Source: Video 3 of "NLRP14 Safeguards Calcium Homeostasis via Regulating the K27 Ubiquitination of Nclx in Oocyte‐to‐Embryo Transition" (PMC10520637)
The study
The authors made Nlrp14 knockout mice and compared oocytes and early embryos from knockout and control females, testing what maternal NLRP14 does at the oocyte-to-embryo transition.

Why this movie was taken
It is listed as the control for a matching film of Nlrp14 knockout oocytes. Control means oocytes from Nlrp14+/+ or Nlrp14+/- females. Six oocytes, apparently metaphase II, are in one field, with no separate panels. They are activated without sperm (parthenogenetic activation) in calcium-free CZB medium with 10 mM SrCl2. Green is a cytoplasmic calcium dye, brighter when calcium rises: Fluo-4 AM for this experiment according to the text, although the methods also mention Fluo-8 AM. Time-lapse confocal imaging. The printed clock, read as h:min:s, runs from about 0:15:11 to 3:08:45 over 320 frames, so roughly 33 s per frame on average. What clock zero marks is not stated. No scale bar.

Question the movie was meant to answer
How does cytoplasmic calcium behave over time in each control oocyte during parthenogenetic activation?

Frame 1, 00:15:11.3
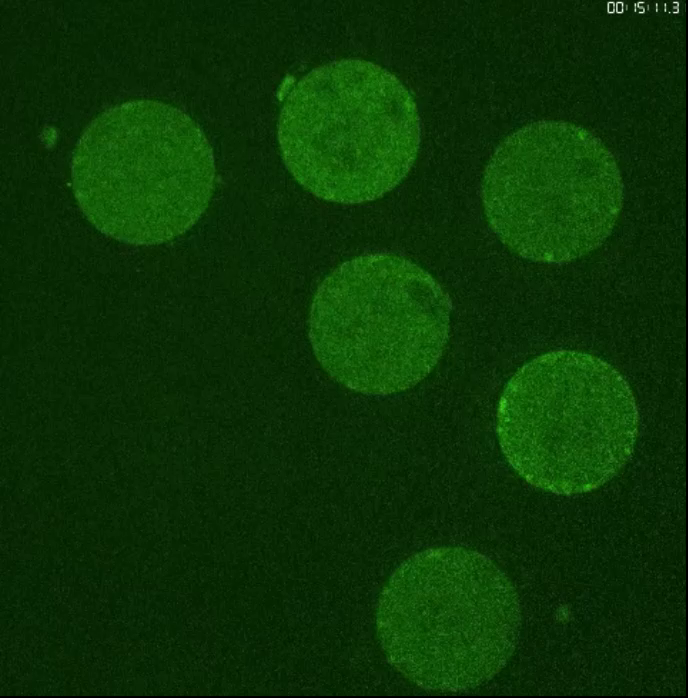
These are six mouse eggs, apparently arrested at metaphase II, where Emi2 holds the APC/C inactive and keeps cyclin B-CDK1 high. At fertilization, sperm PLCζ generates IP3, which opens IP3R1 channels in the endoplasmic reticulum. Calcium is released in repeated spikes, SERCA pumps it back, and influx across the plasma membrane replaces what is lost. The spikes act through CaMKII to destroy Emi2 and release the egg from arrest.

Here strontium replaces the sperm. From other work, it enters largely through TRPV3 and promotes IP3R1 opening, so with no calcium in the medium the spikes must draw mainly on internal stores. The film therefore probes store content, release and reuptake in eggs with maternal NLRP14. The dye can also respond to strontium itself.

At this moment all six eggs look to be at or near resting calcium: their dye signal is low and fairly even, with no egg flaring and no wave crossing one. Modest brightness differences could reflect dye loading as much as calcium. Small bright cortical spots are probably dye trapped in organelles or vesicles. The dim pocket beneath the cortex of the central egg may be the spindle region, which excludes many organelles, but nothing here labels chromosomes.

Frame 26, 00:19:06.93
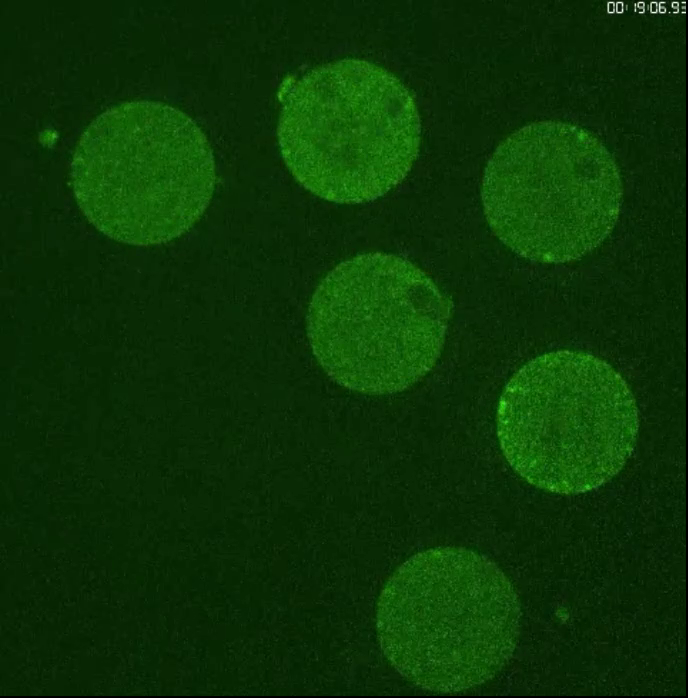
The eggs remain between calcium releases: over roughly four minutes, none shows a flare or a wave in the frames seen, and dye signal stays near its starting level in all six. Strontium is either still building up towards the level that sensitises IP3R1, or the eggs are in a gap between spikes. The film cannot separate these, because clock zero is undefined and earlier spikes could have gone unrecorded. The steady baseline does suggest that calcium clearance is keeping up with any leak.

The central egg's dim subcortical pocket is now more sharply defined, and the overlying cortex bulges slightly more. That would fit a spindle beneath its actin-rich cap, perhaps starting the movements that lead to second polar body extrusion, but a small rotation or focus shift could look the same. Similar, fainter pockets lie near the cortex of the top and upper-right eggs, supporting the spindle reading without proving it.

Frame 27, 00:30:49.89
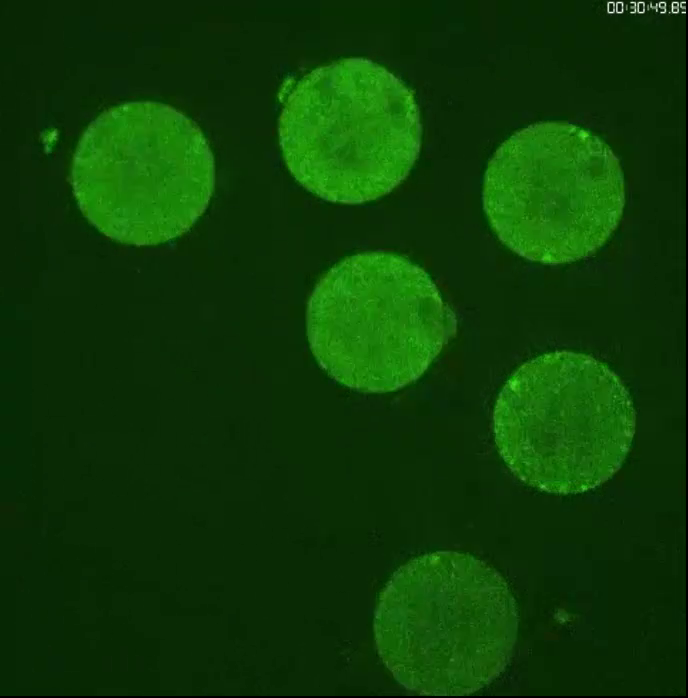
Four of the six eggs now hold strongly raised cytoplasmic calcium: dye signal has climbed by half to three quarters throughout the left, top, upper-right and central eggs. The lower-right and bottom eggs have also lifted, but only by about 25% and 17%. Strontium has probably sensitised IP3R1 enough for store release to outpace SERCA in the four. The even signal fits calcium that has already spread through the egg, since release waves typically cross in seconds. The smaller lift in the other two may be strontium entering and binding the dye; a change in illumination is a weaker alternative, although the dark medium has not brightened. Nearly twelve minutes separate these frames, so in the four bright eggs this could be a spike, a long first transient or a slow baseline rise.

The central egg's bulge projects further, beside its still-dim pocket. After strontium activation, the actomyosin cap over the spindle is known to protrude before the second polar body forms (PMC3179692), so this strengthens the case for cortical outpocketing, but no constriction is visible and rotation remains possible.

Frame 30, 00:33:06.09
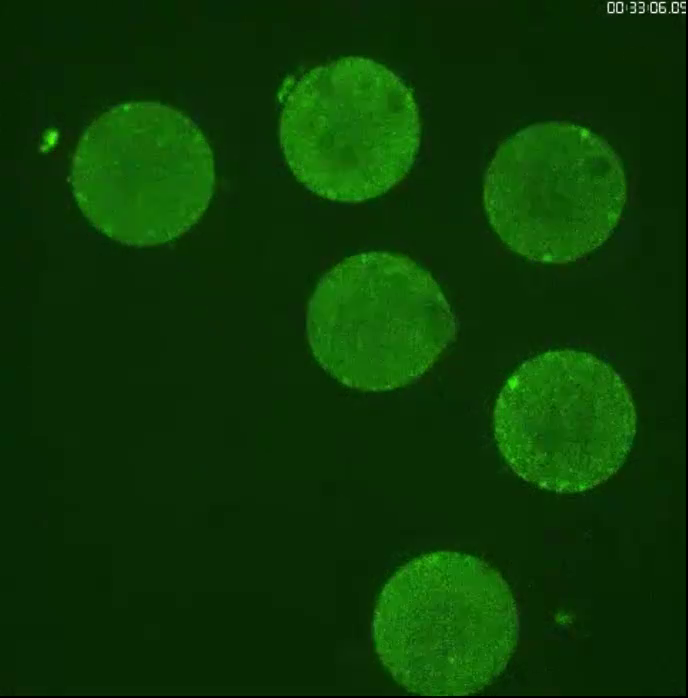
All four raised eggs are clearing calcium from the cytoplasm: dye signal has fallen by about a fifth to a third in the left, top, upper-right and central eggs within 2 min 16 s. This reversal shows that most of their earlier rise was transient. SERCA is probably refilling the endoplasmic reticulum as IP3R1 closes, with some calcium pumped out or taken up by mitochondria. The printed clock jumps straight across the interval, so the speed of decay is unresolved.

The bottom egg meanwhile moves the opposite way, its signal rising by nearly half throughout, while the lower-right egg does not change. Opposite changes in one bath point to each egg running its own release-and-reuptake cycle rather than following the medium. Yet the four clearing eggs and the lower-right egg all sit about 20–30% above their level at 15–19 min. That shared lift fits strontium entering every egg and binding the dye, or a slightly higher resting calcium, though an illumination change is not excluded.

The central egg's discrete bulge has become a smooth cone, and its dim pocket is less distinct. A protruding actomyosin cap is known to form a cone as anaphase begins (PMC3179692), but rotation could also do this; no polar body has pinched off.

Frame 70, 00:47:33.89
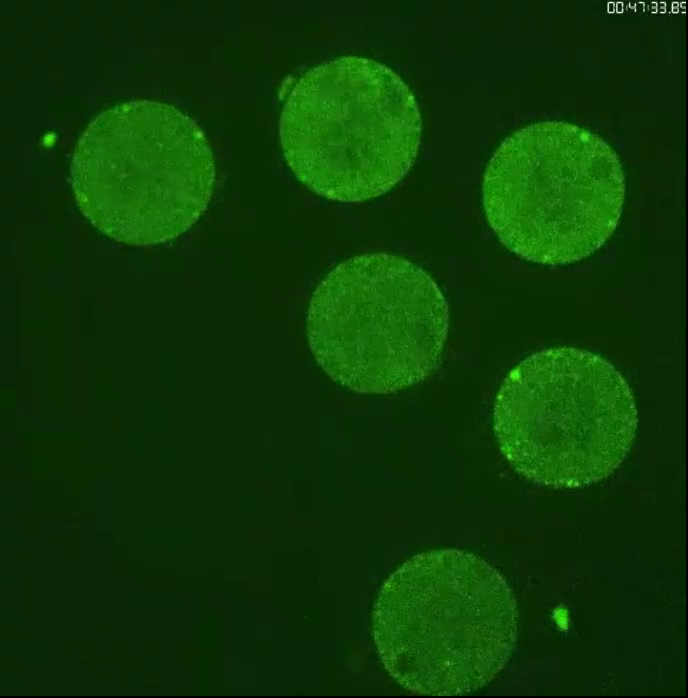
The eggs are now oscillating: all six release calcium within about five minutes and then recapture it on their own schedules. After the bottom egg finishes its earlier release by about 34 min, the left egg fires at 35:20, the lower-right at 36:27, the top and upper-right at 37:37, the central at 39:50 and the bottom again at 40:22. The left, top and upper-right eggs then fire a second time, at 44:46, 45:21 and 47:02, and the upper-right is still raised. Each rise is nearly complete within one 33-s step, whereas recovery takes roughly two to three minutes and ends in a sharp drop, fitting regenerative IP3R1 opening followed by slower SERCA-driven clearance.

Repeated release without external calcium implies that SERCA reloads the stores between spikes, probably helped by strontium entering and being stored. The repeats are 9.4 min apart in the left and upper-right eggs and 7.7 min in the top egg. Sampling is continuous here and each spike lasts several samples, so these are probably true intervals.

The central egg's cone blunts and is absorbed into a nearly round outline, with no polar body visible. That weakens the extrusion reading, though rotation of the egg or spindle could have carried the site out of view. A dim pocket has appeared near the bottom egg's cortex, possibly its spindle region.

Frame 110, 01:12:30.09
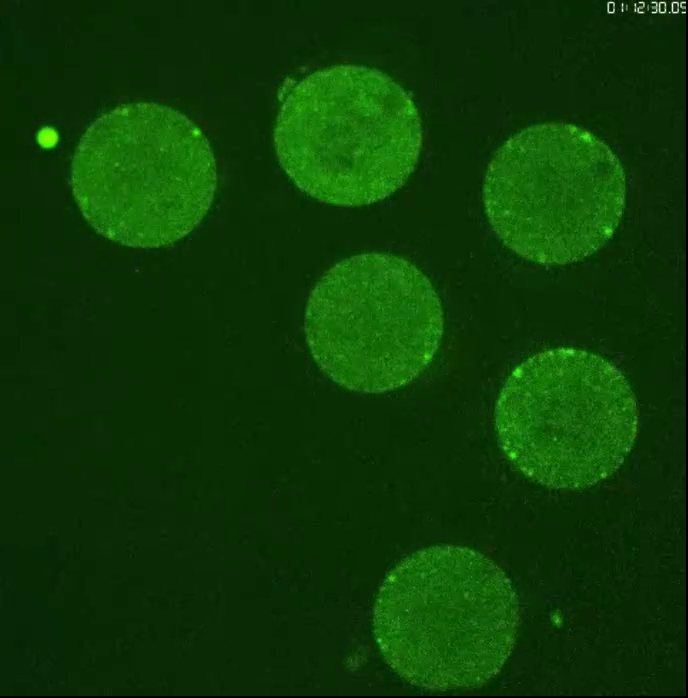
The eggs keep releasing and recapturing calcium independently, but each now fires less often. The upper-right egg clears its transient by about 49:50. The bottom egg fires at 1:03:35 and is back near baseline by 1:05:14, the lower-right fires at 1:05:48 and recovers by about 1:08:30, and the upper-right fires at 1:07:59 and is clear by 1:10:14. The bottom egg's recovery within about 1 min 40 s suggests brisk reuptake, probably by SERCA, with enough store left for further release after an hour without external calcium. The left, central and top eggs show no spike in the frames seen; the top egg holds a steady, brighter baseline, which may be dye loading. The clock skips from 49:49 to about 1:03 with a single time point between, so spikes may be missing there.

The central and bottom eggs' dim pockets vanish across that skip, just as the body beside the left egg changes from a small fragment to a round disc. A focus change is therefore the simplest explanation, and the loss need not mean spindle movement. The upper-right egg's pocket persists, and no egg has visibly extruded a second polar body.

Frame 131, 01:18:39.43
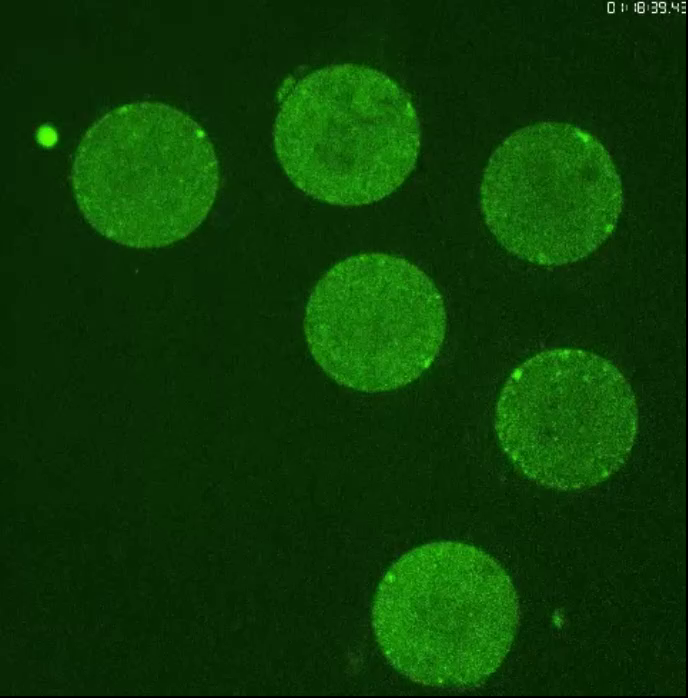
The eggs fire in turn, and the bottom egg is now releasing calcium. The top egg flares first, within about 32 s, is still raised at 1:15:12 and has mostly subsided by 1:15:44. The central egg rises by 1:16:53 and is part-way down now, while the bottom egg goes from baseline to a bright, even signal within the last 35 s. The left, upper-right and lower-right eggs show no spike.

The abrupt rise and minutes-long recovery fit regenerative IP3R1 opening, in which released calcium recruits more channels, followed by slower clearance, probably mainly by SERCA. The bottom egg's last two flares began 15 min apart across an evenly sampled stretch, about twice the shortest intervals seen near 40 min, so its cycle has probably lengthened as it refills from a closed calcium supply.

The top egg spikes from, and returns to, its brighter baseline, so that baseline is not one prolonged release. Its flare adds only about a quarter to its resting signal, against a third to a half in the other eggs, which fits extra dye or dye trapped in organelles, although a higher resting calcium is possible. The central egg's outline begins to widen along one axis as its calcium falls. The upper-right egg's pocket persists, and no second polar body is evident.

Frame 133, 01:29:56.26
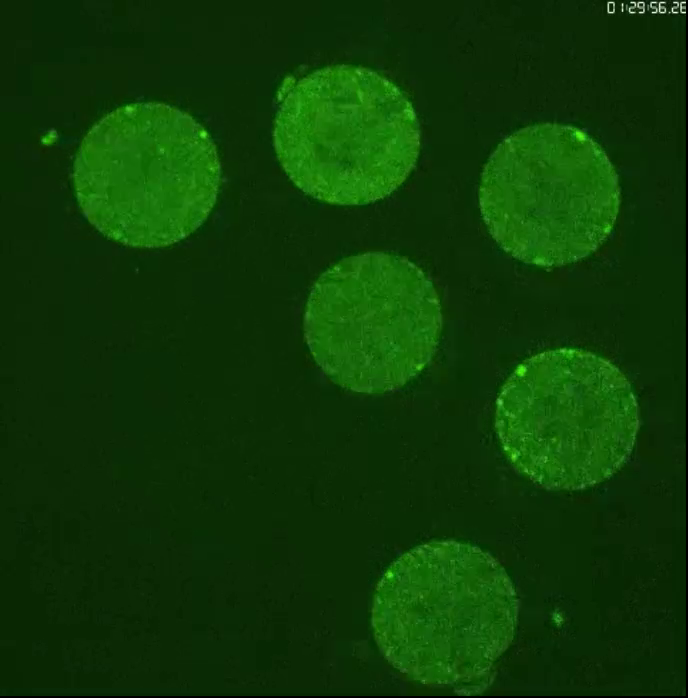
The bottom and central eggs have cleared calcium from their cytoplasm and are back near baseline, so both flares seen at 1:18 were transient. SERCA has probably refilled the stores, helped by efflux. The clock skips more than 11 minutes here, so decay rates and any spikes within the gap are lost. No egg is clearly flaring now, and the top egg's remaining brightness matches its usual higher baseline.

A small, dim, rounded body now sits against the bottom egg, whose outline is flattened beside it. This is the best candidate yet for a second polar body, and exit from meiosis II would be plausible at this stage. However, its formation was not recorded, and it could be a first polar body or fragment brought into view by refocusing or rotation. The upper-right egg's dim pocket has also faded, which would fit spindle movement or disassembly. But the round body beside the left egg now appears as a small irregular remnant, so a focus change could explain several of these differences.

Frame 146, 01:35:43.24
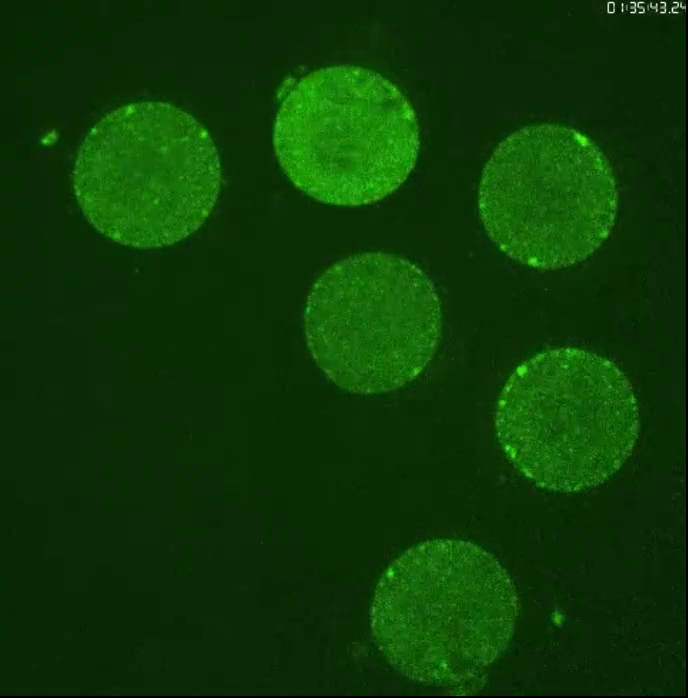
The top egg has begun a new calcium release. Its dye signal stays near its usual higher baseline until 1:35:09, then rises through the whole cytoplasm within the next 34 s, while the other five eggs show no spike. A rise confined to one egg again points to an internal trigger. Its stores were probably reloaded by SERCA after the flare at 1:13 until strontium-sensitised IP3R1 could fire regeneratively again. The two flares are about 23 min apart at most, since the clock gaps, including just over two minutes near the start of this interval, could hide others.

The body against the bottom egg persists for nearly six minutes, though it is fainter and the egg's outline beside it looks fuller. It therefore was not a momentary artefact, but with no constriction recorded, a second polar body remains unproven. The top egg's dim inner patch stays darker during the flare, perhaps an organelle-poor region, though its identity is unclear.

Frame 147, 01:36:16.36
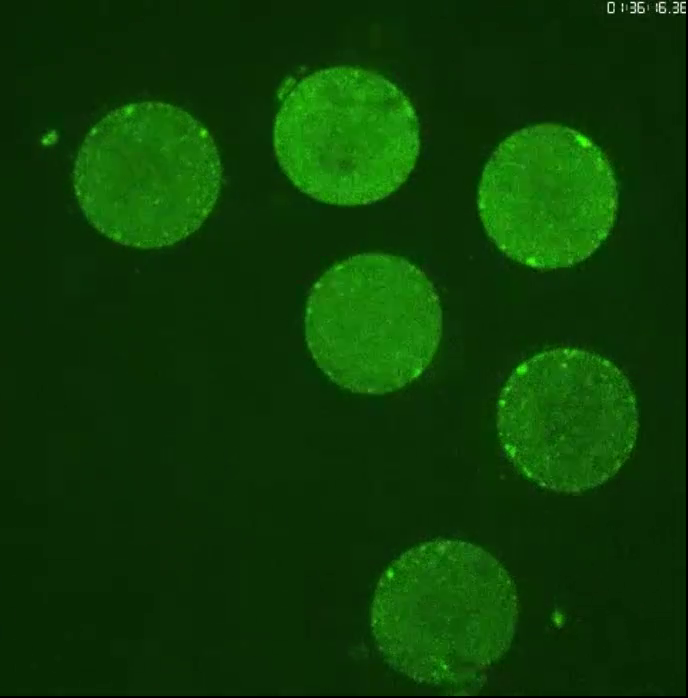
The upper-right and central eggs have now released calcium too, each going from baseline to a raised signal throughout the cytoplasm within 33 s. The top egg stays raised, perhaps just past its peak. The left, lower-right and bottom eggs remain low, so three eggs have fired within about 67 s while three stay quiet in the same bath. A change in the medium or detector should affect all six, so this near-coincidence is probably chance overlap of independent cycles, although a shared disturbance that triggers only eggs with well-loaded stores is possible.

The rise fits regenerative IP3R1 opening, with any wave finished between frames. The last rises seen in these two eggs began roughly 28 min (upper-right) and 19 min (central) ago, upper limits given the clock gaps. Both eggs evidently still hold releasable calcium after 80 min or more without an external supply.

The top egg's inner dark patch persists as a smaller spot, still unidentified. The body against the bottom egg is unchanged.

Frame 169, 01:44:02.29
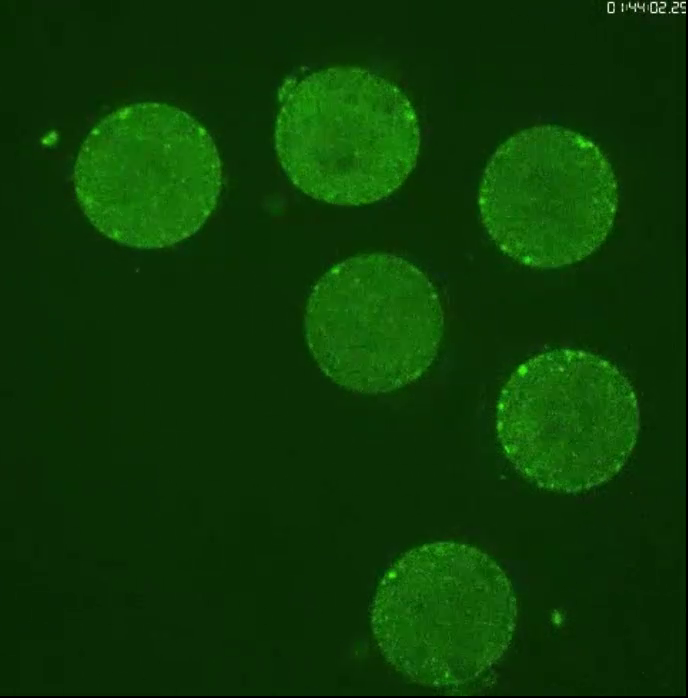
The four eggs that fired recapture their calcium at different speeds, while the left and lower-right eggs stay quiet. The bottom egg joins the cluster at 1:36:50 and falls back by 1:38:31, its first flare seen since 1:18. The upper-right egg also clears by 1:38:31, but the central and top eggs are still partly raised then and settle at about 1:39. The differing decays could reflect unequal SERCA or efflux rates, or how long IP3R1 stays open.

The central egg changes shape as it clears: its outline widens by a few per cent along one axis and narrows along the other, most strongly nearly three minutes after its calcium rise, then rounds up again by about 1:43. In fertilized mouse eggs, calcium transients drive actin-dependent cytoplasmic movements (PMC3334266), so a cortical contraction triggered by the spike is the likely cause.

Four eggs firing within about two minutes makes the chance overlap I favoured less secure, though a shared trigger remains unproven. The body beside the bottom egg is now fainter, but a small dark spot lies in the egg's cytoplasm next to it. A second polar body beside egg chromatin would look like this, yet neither is labelled.

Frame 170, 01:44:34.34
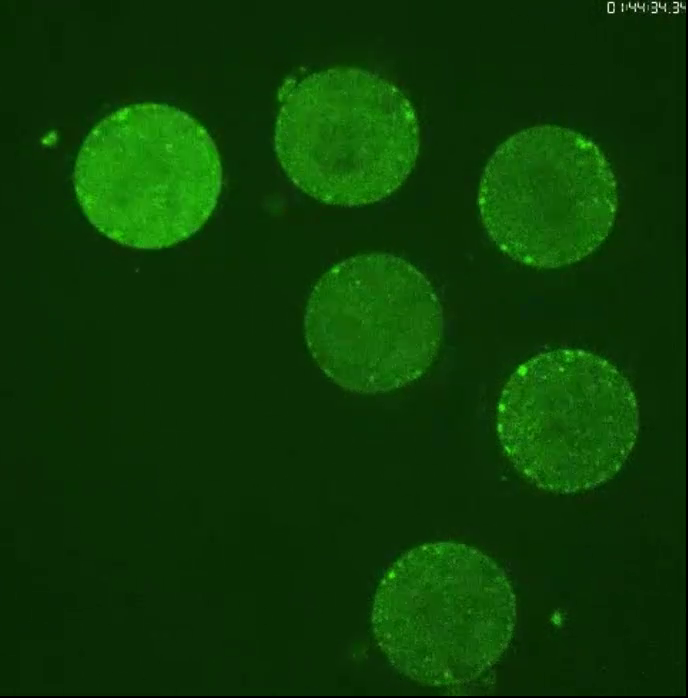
The left egg has now fired a full calcium release. Its dye signal, level for the preceding ten minutes, jumps by about half throughout the cytoplasm within 32 s, while the other five eggs do not change. No slow rise precedes it at this sampling, so any gradual leak or strontium entry that brought IP3R1 to threshold was too small or too brief to see. Above threshold, released calcium recruits further channels and the rise becomes regenerative.

The bright signal is nearly even, so any wave crossed between frames and its origin is lost. This is the left egg's first flare in the frames seen since about 45 min, and it was quiet throughout two well-sampled quarter-hours in between, though the clock gaps could hide others. Its stores evidently still hold releasable calcium. By firing alone, minutes after the four-egg cluster, it again favours a largely egg-specific trigger, without excluding a shared stimulus for that cluster.

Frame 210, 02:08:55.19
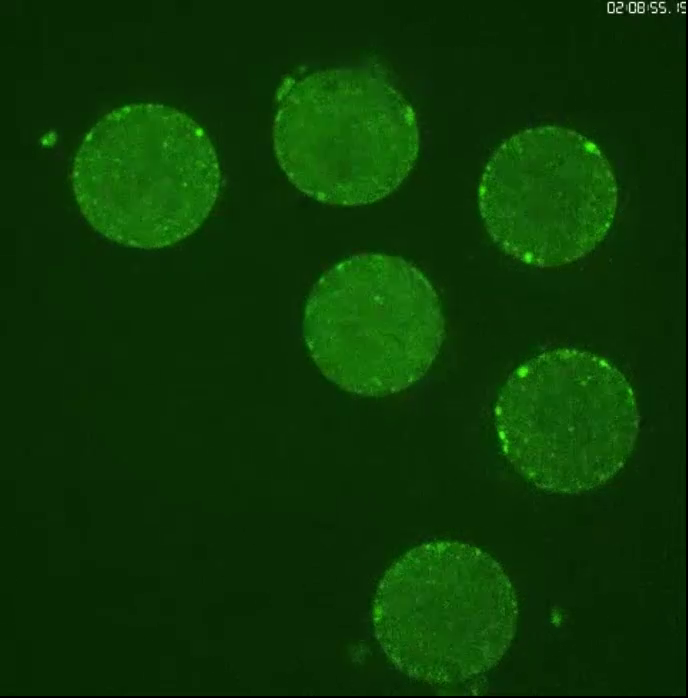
The left egg recaptures its calcium, and then the top, upper-right and central eggs each release theirs separately. The left egg is back at baseline about 1 min 40 s after its rise, confirming a discrete spike. The top egg is raised in the single time point at 1:58:57, within the clock's skip, and has cleared by 2:01:09. The upper-right egg fires at 2:03:55 and is clear by 2:06:07, and the central egg is low then but bright throughout now. Release therefore continues almost two hours into the record without external calcium, so SERCA is probably still reloading enough store for IP3R1 to fire. The last rises seen in the upper-right and central eggs began about 28 and 33 min earlier; spikes may be lost in the skip after 1:47:50.

The top egg's outline has flattened beside a faint, hazy body that has become visible at its cortex. Second polar body extrusion is possible, but no constriction was recorded, and a faint body beneath this egg has also vanished, so refocusing could contribute.

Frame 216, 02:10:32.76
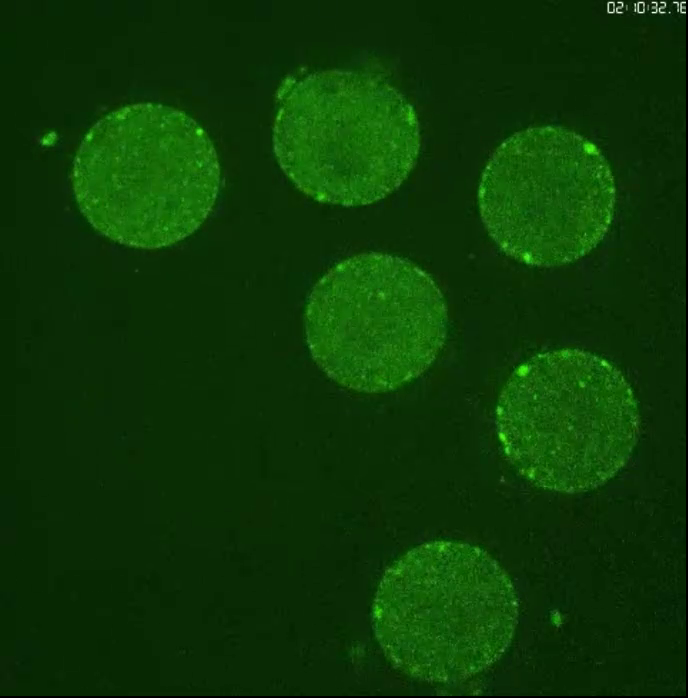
The central egg is slowly clearing the calcium it released: its dye signal eases only slightly and remains well above its resting level after 1 min 38 s. Clearance, probably mainly by SERCA refilling the endoplasmic reticulum, is only gradually overtaking release. Some IP3R1 channels may still be open, or pumping may be slow this late. The other five eggs show no new spike, so this release again stays within one egg.

As the signal falls, the central egg's outline shortens by about 2% along one axis and widens along the other. It deformed along the same axes after its release at 1:36, so rotation is now an unlikely explanation. Calcium transients in fertilized mouse eggs drive actin-dependent movements (PMC3334266), and a spike-triggered contraction of the actomyosin cortex is the likely cause here, perhaps uneven because the cortex over the spindle is stiffer or more contractile.

The top egg's inner dark patch persists. It could be an organelle-poor region or an early pronucleus, but without a chromatin label neither can be confirmed. The hazy body at that egg's cortex also persists, with no constriction seen.

